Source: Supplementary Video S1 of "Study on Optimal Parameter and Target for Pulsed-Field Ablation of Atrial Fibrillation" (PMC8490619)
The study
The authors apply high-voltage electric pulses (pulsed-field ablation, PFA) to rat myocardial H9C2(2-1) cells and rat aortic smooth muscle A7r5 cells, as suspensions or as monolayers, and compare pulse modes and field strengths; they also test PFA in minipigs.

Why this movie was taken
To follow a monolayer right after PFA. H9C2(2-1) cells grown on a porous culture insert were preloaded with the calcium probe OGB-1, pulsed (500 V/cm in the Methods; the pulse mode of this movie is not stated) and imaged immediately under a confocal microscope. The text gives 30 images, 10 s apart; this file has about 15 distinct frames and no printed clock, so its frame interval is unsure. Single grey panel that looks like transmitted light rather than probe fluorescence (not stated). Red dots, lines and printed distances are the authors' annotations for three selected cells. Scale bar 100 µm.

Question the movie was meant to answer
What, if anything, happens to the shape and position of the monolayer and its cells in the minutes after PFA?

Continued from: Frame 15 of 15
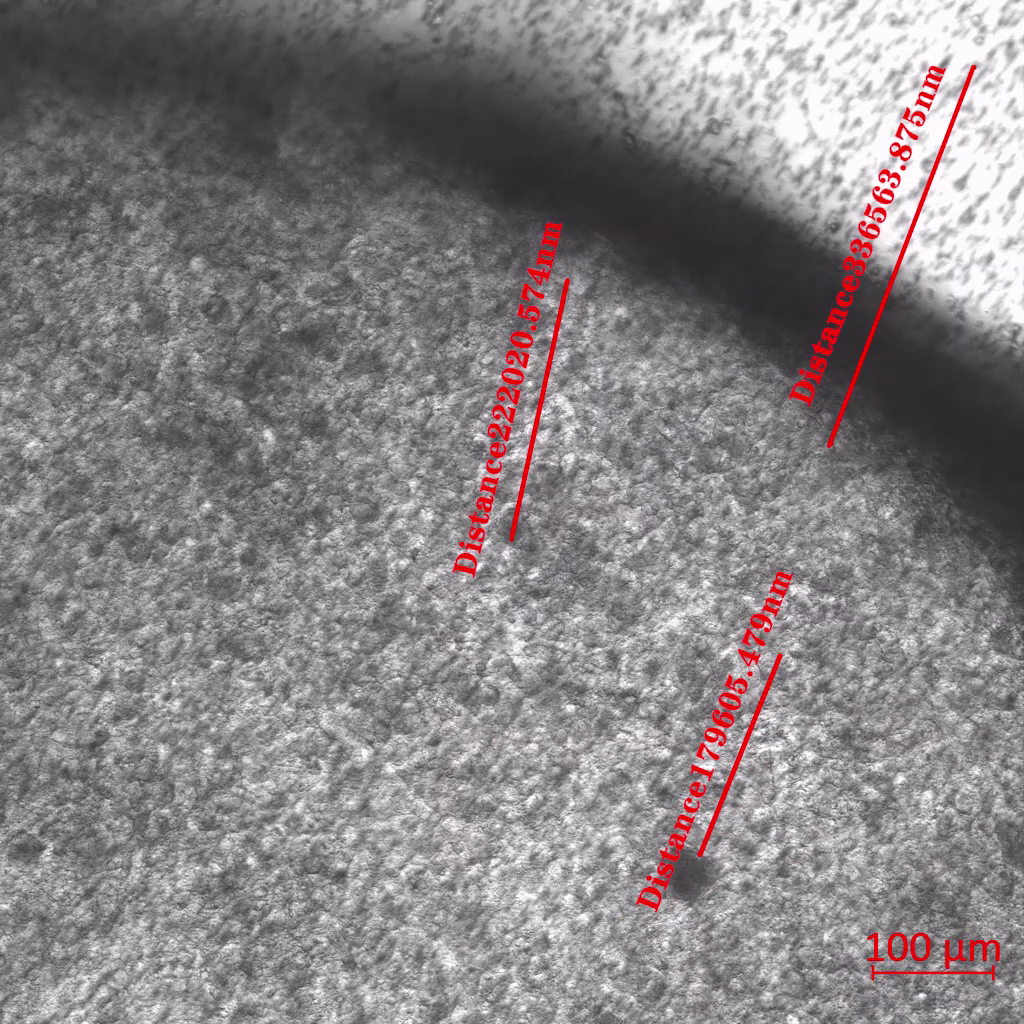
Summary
The H9C2 sheet behaves as a tensed, connected layer whose grip on the membrane has probably failed, so it shrinks inward. In other work, a single 100 µs, 400 V/cm pulse raises calcium in H9c2 cells (PMC8588460), and pulses fragment actin in endothelial sheets (PMC3531359). Loss of adhesion is less certain: pulses of 200–1000 V/cm barely affected fibroblast adhesion (PMC3382426). Here, actomyosin tension passed through cell-cell contacts probably provides the pull.

The sheet is already continuous and pulsed at frame 1. By frame 3 a dark, probably folded edge has moved in, with bare membrane opening behind it. The clump moves about 66 µm in frames 1–5, 56 µm in frames 5–9 and 32 µm in frames 11–15; the upper dark cell moves about 87, 67 and 39 µm. Speed peaks around frames 3–4 and then falls by about 8% per frame, although motion continues at frame 15. At 10 s per frame the movie lasts about 140 s; if these are every second image, about 280 s.

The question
The monolayer changes both position and shape: it retracts from its margin, and its cells move inward together without a visible tear. Frames 1, 5, 9 and 15 show this best. Tracked cells match the authors' final distances of about 222 µm (upper cell) and 180 µm (clump) within a few percent. The rim's inner border recedes about 300 µm, somewhat less than the printed 337 µm. Membrane marks stay put behind the sheet, and their speckle stays fixed beneath it from frame 1, so neither stage drift nor membrane bending explains the motion.

The answer is clear for the sheet's movement but partial overall. Individual borders are unresolved, so swelling, blebbing or rounding of single cells cannot be judged. With no pre-pulse frames or unpulsed sheet, the movie cannot show that PFA caused the retraction.

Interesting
Contraction is biaxial but unequal. Between frames 1 and 15 the interior shortens about 15% along the retraction and 9% parallel to the edge, losing about 23% of its area. The inequality narrows with time, and deep cells catch up with shallow ones. This suggests tension throughout the sheet, with release spreading inward from the margin. Fairly sure of the strain; test by mapping it over the whole insert and varying field direction.

The smooth slowing looks like one relaxation, falling to about a third in 12 frames (2 min at 10 s per frame, 4 min at 20 s). Cells peak at about 2.3–2.6 µm/s near the edge if frames are 10 s apart and end near 0.7–0.9 µm/s, or half these at 20 s; either is far faster than typical crawling. Keratinocyte sheets freed with dispase shrink to 20–25% of their area, but only to 60–70% after blebbistatin (PMC3599259), so myosin and stored tension can both contribute. Unsure of the driver; test with blebbistatin, ROCK inhibition or calcium-free medium, and by releasing an unpulsed sheet enzymatically.

The interior below the rim dims by about 14% while the bare membrane stays equally bright, and its texture becomes finer. The layer is probably becoming denser or thicker as its area shrinks, though lifting or focus drift could contribute, since the clump's outline softens. Moderate confidence; test with confocal z-stacks of labelled membrane, and paxillin imaging to see whether adhesions fail before cells move.

